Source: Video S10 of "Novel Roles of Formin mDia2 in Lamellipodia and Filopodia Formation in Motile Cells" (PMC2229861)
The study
The authors remove the formin mDia2, an actin nucleator, or express altered versions of it in cultured motile cells, and use light and electron microscopy to test what it does in protrusion of the cell edge.

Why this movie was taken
It is part of the tests of how mDia2 is targeted within the cell. A living B16F1 mouse melanoma cell, not depleted of its own mDia2, expresses GFP-FH1FH2-mDia2 (amino acids 519-1007). This fragment keeps the module that nucleates actin and binds barbed filament ends but lacks the N-terminal regulatory region. One panel. The caption does not explain the colours; in related movies of the paper GFP is shown in red over a phase contrast image, so red here is probably the GFP fusion and the blue-green image probably phase contrast. The printed clock, apparently minutes:seconds, runs from 00:00 to 13:40 over about 40 frames, roughly 20 s apart if evenly spaced. No scale bar is visible or stated.

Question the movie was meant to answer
Where is this mDia2 fragment found in a living cell, and what does the cell edge do over time while it is expressed?

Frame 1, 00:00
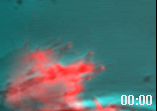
The edge of a B16F1 melanoma cell is set up here to show where an unregulated formin fragment goes. These cells normally advance by polymerizing actin against the membrane: branched, Arp2/3-nucleated networks push out sheet-like lamellipodia, and bundles of long parallel filaments push out filopodia. Formins can feed both. The FH2 dimer nucleates a filament and stays on its growing barbed end while FH1 delivers profilin-actin. In full-length mDia2, N-terminal sequences bind Rho-family GTPases and help keep the protein autoinhibited until needed. GFP-FH1FH2 lacks them, so the movie asks whether the catalytic module alone can find protrusion sites, in a cell that still has its own mDia2.

At the start the cell already bears several thin, filopodium-like projections from a ragged margin, and the GFP fusion is concentrated in small spots at the tips of some of them. Filopodial barbed ends gather at tips, so this fits fragment bound there, although one frame cannot show that these projections are growing. The fusion is also abundant behind the edge, in an uneven band and patches. These may be thick or folded cytoplasm holding unbound protein, or fragment bound to actin; widefield intensity alone cannot separate the two.

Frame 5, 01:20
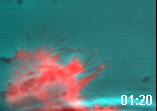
The B16F1 cell is now actively extending filopodium-like projections, so at least some of the processes seen at the start were growing. The clearest, on the margin facing away from the cell body, lengthens quickly for about 40 s and then nearly stalls, with a GFP-FH1FH2 spot at its tip throughout. This fits fragment bound to barbed ends that elongate against the tip membrane, though riding along would look the same as driving growth. Beside the thick, fusion-rich lobe, another projection's tip moves outward for about a minute and then stops, while the peak of its tip signal roughly halves. That spot also broadens at times, so spreading fragment or a small focus change could explain the dimming; it is weak evidence that signal and growth are uncoupled. Next to it, a thicker protrusion pushes out, first as a faint veil and then as a taper ending in a bright spot.

Meanwhile the lobe itself draws back and rounds up behind these projections, so local contraction or loss of adhesion probably accompanies protrusion. A dark ribbon carrying some GFP also appears on the far flank by 00:40, perhaps a folding or retracting thin edge.

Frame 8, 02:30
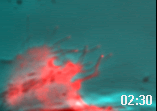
The B16F1 cell keeps its filopodium-like projections while the thicker cytoplasm behind them withdraws. The thick protrusion noted earlier loses its broad base, leaving a thin stalk bent at an elbow, and a rounded, fusion-rich bulge collects where it joins the cell. Its GFP-FH1FH2 tip spot almost stands still until 02:00, then moves outward along the line of the segment beyond the elbow, which becomes longer by about half by 02:30. The spot stays compact and bright through both the pause and the renewed movement. Formin held on barbed ends whether or not they elongate is one explanation, and binding to other tip components is another; part of the late movement could also be the bundle straightening as the web of cytoplasm around it drains.

On the opposite flank, two projections lengthen further, one mainly after 02:00, with faint tips, although drifting out of focus could also dim them. Tip brightness is therefore not a simple readout of growth rate here.

Between the lobes, the margin rounds into a deep concave bay and a short spike shrinks back. Such arcs are typical of edges under tension between anchored points, so contraction is probable, but neither myosin nor adhesions are labelled.

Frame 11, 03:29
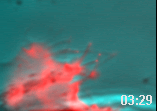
The B16F1 cell is now remodelling its projections one by one. The bent protrusion loses fusion from its outer segment while a compact, GFP-FH1FH2-rich bulge forms at the elbow, joined to the cell by a thin stalk. Cytoplasm has probably drained or been pulled back to the elbow, leaving a thin bundle beyond it; bundle buckling or local membrane tension could also contribute. That bundle flexes from side to side about the elbow, keeping its length and a small spot at its far end, so tip retention appears separable from bulk cytoplasmic fusion in the shaft. By 03:29 a thin process from the central lobe reaches across to it, with a second spot where the two meet.

Nearby, another projection from the central lobe lengthens until about 03:09 and its tip spot becomes clearer, then it leans over with little further extension and keeps the spot. Here tip signal and advance coincide only at first. Another projection holds its spot while nearly stationary, so the link remains loose.

On the opposite flank, the faint projections that had lengthened fade from view, through retraction or lifting out of focus. The adjacent lobe's margin advances slightly and gains a fusion-rich patch, while the deep bay opens into a broader arc, suggesting redistributed edge tension.

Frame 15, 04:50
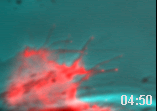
The B16F1 cell now lengthens several projections while clearing the elbow bulge. The bulge moves toward the central lobe after 03:50, shrinks by 04:30 and becomes a slim strand meeting a new taper from that lobe. Its fusion-rich cytoplasm has probably been drawn inward, with contraction or membrane tension as likely causes.

Between 03:29 and 03:50 the thin bundle beyond the elbow leaves its old position, and a segment of the same length, also spot-tipped, points outward from the bulge. The bundle has therefore probably swung about the elbow rather than a new projection growing so fast, though 20 s sampling cannot prove they are the same. It then creeps outward. Its GFP-FH1FH2 spot looks faint at 04:10 and bright at 04:30, but neighbouring tips blur and sharpen with it, so this is mainly focus, not fragment arriving. A second spot lies partway along the shaft, possibly a shorter overlapping projection. The longest projection beside it, and one nearer the bay, advance steadily.

On the opposite flank, a long projection reappears by 04:30, so the earlier fading was probably partly a focus effect. Fusion gathers along that lobe's margin, then thins by 04:50; the same stretch darkens in phase, so a thickened fold or ruffle is likelier than recruitment to the edge. The central margin becomes scalloped with small points, perhaps new protrusions or edge left behind between retracting stretches.

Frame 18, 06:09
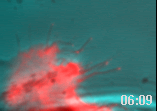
The B16F1 cell pulls in its central lobe while its filopodium-like projections persist. The lobe's two tapers shorten and merge by 05:30, then round into a blunt, fusion-rich mass. The projection above keeps its tip spot but loses its visible strand to this lobe. It now bends from a fusion-rich elbow, linked by a faint process toward the flank lobe, and that elbow shifts toward the flank. Tension probably drives both changes, with adhesion or bundle stiffness holding the outer segment in place.

The mid-shaft GFP-FH1FH2 spot separates sideways from its neighbour after 05:09 and advances by 06:09 as the tip of its own projection. That supports the overlap suggested earlier, and shows the fragment moving with a growing tip, as barbed-end binding predicts.

On the flank, fusion-rich cytoplasm redistributes as the margin nearest the bay pushes outward. Faint new projections appear farther along without clear tip spots, so detectable enrichment is not universal, though focus or low signal could hide it.

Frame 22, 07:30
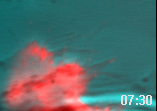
The B16F1 cell now pushes out a broad stretch of edge instead of only thin projections. Between the central lobe and the cell body, the concave margin fills outward after 06:29, starting as a weakly fluorescent fringe that then gains fusion by 07:30. Lamellipodial actin assembly or cytoplasmic flow could do this. Fusion falls off smoothly toward the edge, with no distinct GFP-FH1FH2 line, though bright cytoplasm could mask a weak one.

The longer projection beside it loses its tip spot by 06:49, yet its shaft persists in phase and by 07:30 bows into an arch toward the cell body. The loss of tip signal is therefore not loss of the projection; fragment may have left the tip, or the tip may have moved out of focus as the shaft bent. Its neighbour advances slowly until about 06:49 and then holds, with its signal drawn out along the end of the shaft. The bent projection loses its elbow bulge by 06:49, and its outer segment moves outward but dims, probably as it lifts.

The flank lobe draws in to a peak after 06:29, concentrating fusion near its margin, perhaps by contraction. Beyond it, a spot appears by 07:30 near the end of a faint projection that earlier lacked one, so focus or low signal may indeed have hidden its enrichment.

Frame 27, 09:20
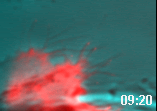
The B16F1 cell returns to thin protrusions, with the shoulder of the central lobe sending out two filopodium-like projections. They lengthen mostly by 08:19, then slow. Both carry clear GFP-FH1FH2 tip spots, and one swings sideways toward its neighbour with its spot intact. This fits fragment staying on barbed ends as growth slows, though binding to other tip components remains possible.

The older projection beside them creeps outward while its tip signal fades, leaving a faint spot farther back. Phase shows a second shaft ending near that spot, so it is probably a shorter neighbour's tip rather than fragment carried rearward with actin. Nearer the cell body, the bowed projection stays arched, with faint spots along and near its end: a flexible process, at most weakly attached along its length.

The flank lobe draws back and loses marginal fusion, while a thin shaft becomes visible between its peak and the distant spot, supporting that spot as a projection tip.

The edge that had broadened beside the cell body partly retreats. From 08:19 a fusion-rich wedge, dark in phase, builds there, probably a ruffle or contracted fold with thicker cytoplasm rather than selective formin recruitment. Farther out, shifting phase-dark folds without detectable fusion also appear by 08:19; they may be ruffles of this cell or the edge of an untransfected neighbour.

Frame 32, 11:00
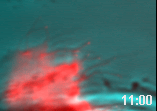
The B16F1 cell is withdrawing the base of a filopodium-like projection while its tip complex stays in place. The central shoulder fills into a fusion-rich taper by 09:40, which then thins and retreats. By 11:00 the taller projection bends from an elbow and appears linked to the flank lobe, repeating the earlier remodelling. Its GFP-FH1FH2 spot persists with little net advance, so retention again does not need fast growth; tension probably moves the base.

Its neighbour's bright spot is gone by 10:00, and a weaker one appears closer to the older projection. The tip may have swung or lost fragment.

On the flank, the farthest projection creeps outward as its spot fades, while the next gains a clear spot by 10:20 with almost no advance. Tip enrichment can therefore change independently of growth, focus permitting. At 10:40 a thin shaft between them bends sharply over to the second one's tip, forming a bridge that is a rounded arch by 11:00. Such processes are evidently flexible, and contact with a neighbour may hold them bent.

Near the cell body, a short spot-tipped projection advances from 09:40 to 10:20, then disappears. The fusion-rich wedge there pulls back, consistent with a transient ruffle or fold. Beyond it, phase-dark folds sweep through and change shape between frames, carrying no detectable fusion.

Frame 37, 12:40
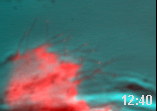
The B16F1 cell's flank lobe now pushes its margin into the bay beneath a fan of filopodium-like projections. Several thin shafts become visible from its shoulder by 11:40, some gaining weak GFP-FH1FH2 spots near their tips by 12:40. The bay-facing margin then broadens and fills with fusion, mostly after 12:00. It shows no distinct edge line, so cytoplasm probably flows or is pushed forward, with actin assembly a possible driver.

The neighbouring peak's projection shows a stop-and-go pattern: its tip advances slightly at first, stalls until about 12:20, then moves outward again. Its spot is brightest during the pause and about half as bright when movement resumes, so fragment persists, and may even accumulate, without growth. The arch beside it is gone by 11:40, its shaft having straightened or pulled away.

The projection bent from the elbow loses its link to the flank lobe by 12:00; its tip dims and drifts sideways without advancing. From its elbow a second spot travels steadily outward through 12:40, probably the tip of a new projection carrying fragment as it grows, dimming on the way.

Nearer the cell body, fusion thickens partway along one shaft, probably cytoplasm or overlapping processes. A long faint projection appears to swing outward at 11:40 and back, suggesting little adhesion along its length. The phase-dark folds beyond remain active, and a dark ribbon returns on the far flank by 12:20.

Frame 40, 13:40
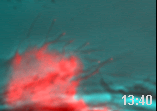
The B16F1 cell is still lengthening filopodium-like projections as the movie ends, and GFP-FH1FH2 remains at many of their tips. Nearest the cell body, the shaft with the mid-shaft thickening loses that swelling and straightens, while a compact tip spot emerges by 13:20 and moves outward by 13:40. Its side branch lengthens until 13:20 with a weak spot, then fades, through retraction or loss of focus. The spot on the neighbouring projection barely moves, so tip retention again spans growth and pause, as barbed-end binding would allow.

In the fan, two projections advance with brighter spots; fusion-rich cytoplasm tapers into the base of one, while the other now bends near its base. The lobe beneath swells into the bay with a diffuse fringe but no distinct edge line. Beside the cell body the phase-dark folds seen since 08:19 continue, one of them curved at 13:40; none carries detectable fusion, so they may be ruffles of this cell or the edge of a neighbour.

Overall, the fragment can reach filopodial tips without the N-terminal region, but the cell's own mDia2 could assist. Whether it drives their growth cannot be judged without a control.

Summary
Filopodia grow when actin bundles elongate at their tip-facing barbed ends. A formin FH2 dimer can nucleate filaments and stay on those ends while FH1 supplies profilin-actin; GFP-FH1FH2 keeps this module without its N-terminal control. At 00:00 the B16F1 cell has a ragged margin with short projections, some already spot-tipped. Projections lengthen in bursts (to 01:20, around 02:30 and 08:00, after 12:20), pause, swing, bend or fade, while fusion often persists at their tips. Some movement is bending rather than growth: one outer segment probably swings about its elbow at 03:29–03:50, a shaft bows into an arch by 07:30, and another bridges to a neighbour's tip at 10:40. Behind them, fusion-rich cytoplasm redistributes: an elbow bulge forms by 03:29 and is drawn in by 04:50, and the central lobe becomes blunt by 06:09. The edge near the cell body broadens at 06:29–07:30, then partly retreats; phase-dark folds without detectable fusion come and go beyond it from 08:19. By 13:40 the bay between lobes has largely filled and a fan of thin projections remains. The cell thus keeps remodelling its edge with little overall advance; contraction, tension and adhesion probably shape it, but none was measured.

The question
The movie answers partly. For location, the fragment repeatedly concentrates at tips of filopodium-like projections (00:00, 03:29, 06:09, 11:00, 13:40) and is abundant in the cell body, so the N-terminal region is not required for tip enrichment. Some tips lack detectable signal, and endogenous mDia2 could help recruit the fragment. No distinct line appears along broader edges, including 06:29–07:30, where fusion simply falls off outward. In a companion movie of the paper, mDia2 lacking only its GTPase-binding domain does form a line along the leading edge before condensing into filopodial dots. Sequences missing here may therefore be needed for edge targeting, but bright, display-saturated cytoplasm could hide a weak line and this is one cell. For behaviour, thin projections grow, pause, bend and disappear while lobes advance and retract. Without an untransfected or GFP-only cell in this movie, it cannot show whether the fragment causes this or is an active nucleator here; in B16-F1 cells Ena/VASP, myosin-X and FMNL3 also contribute to filopodia (PMC10047565).

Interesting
1. Tip spots outlast growth: one stays, and is brightest, through the 11:40–12:20 pause, then dims as its tip moves again. Fragment may stay on slow or capped-off growth sites, or bind other tip proteins. Confidence in retention is fairly high, in mechanism low. Test with FRAP, single-molecule imaging and an FH2 mutant defective in actin binding.

2. Projections' bases can move more than their tips: the 06:09 and 11:00 elbows link sideways toward the flank lobe. Distal adhesion or bundle stiffness may hold the outer segment while cortical tension shifts the base; yet arching and swinging shafts elsewhere suggest many are little attached. Confidence is moderate for the movement, low for the cause. Test with adhesion and actin markers, TIRF or confocal stacks, and myosin inhibition.

3. Tip signal and advance are loosely coupled: one tip dims while creeping forward by 09:20, another brightens almost without advance by 10:20. Fragment may exchange, or other elongation factors may contribute. Focus certainly matters at times, since several tips blur and sharpen together at 03:50–04:30. Confidence is low to moderate. Test with volumetric imaging, a membrane reference and endogenous mDia2 or Ena/VASP depletion.

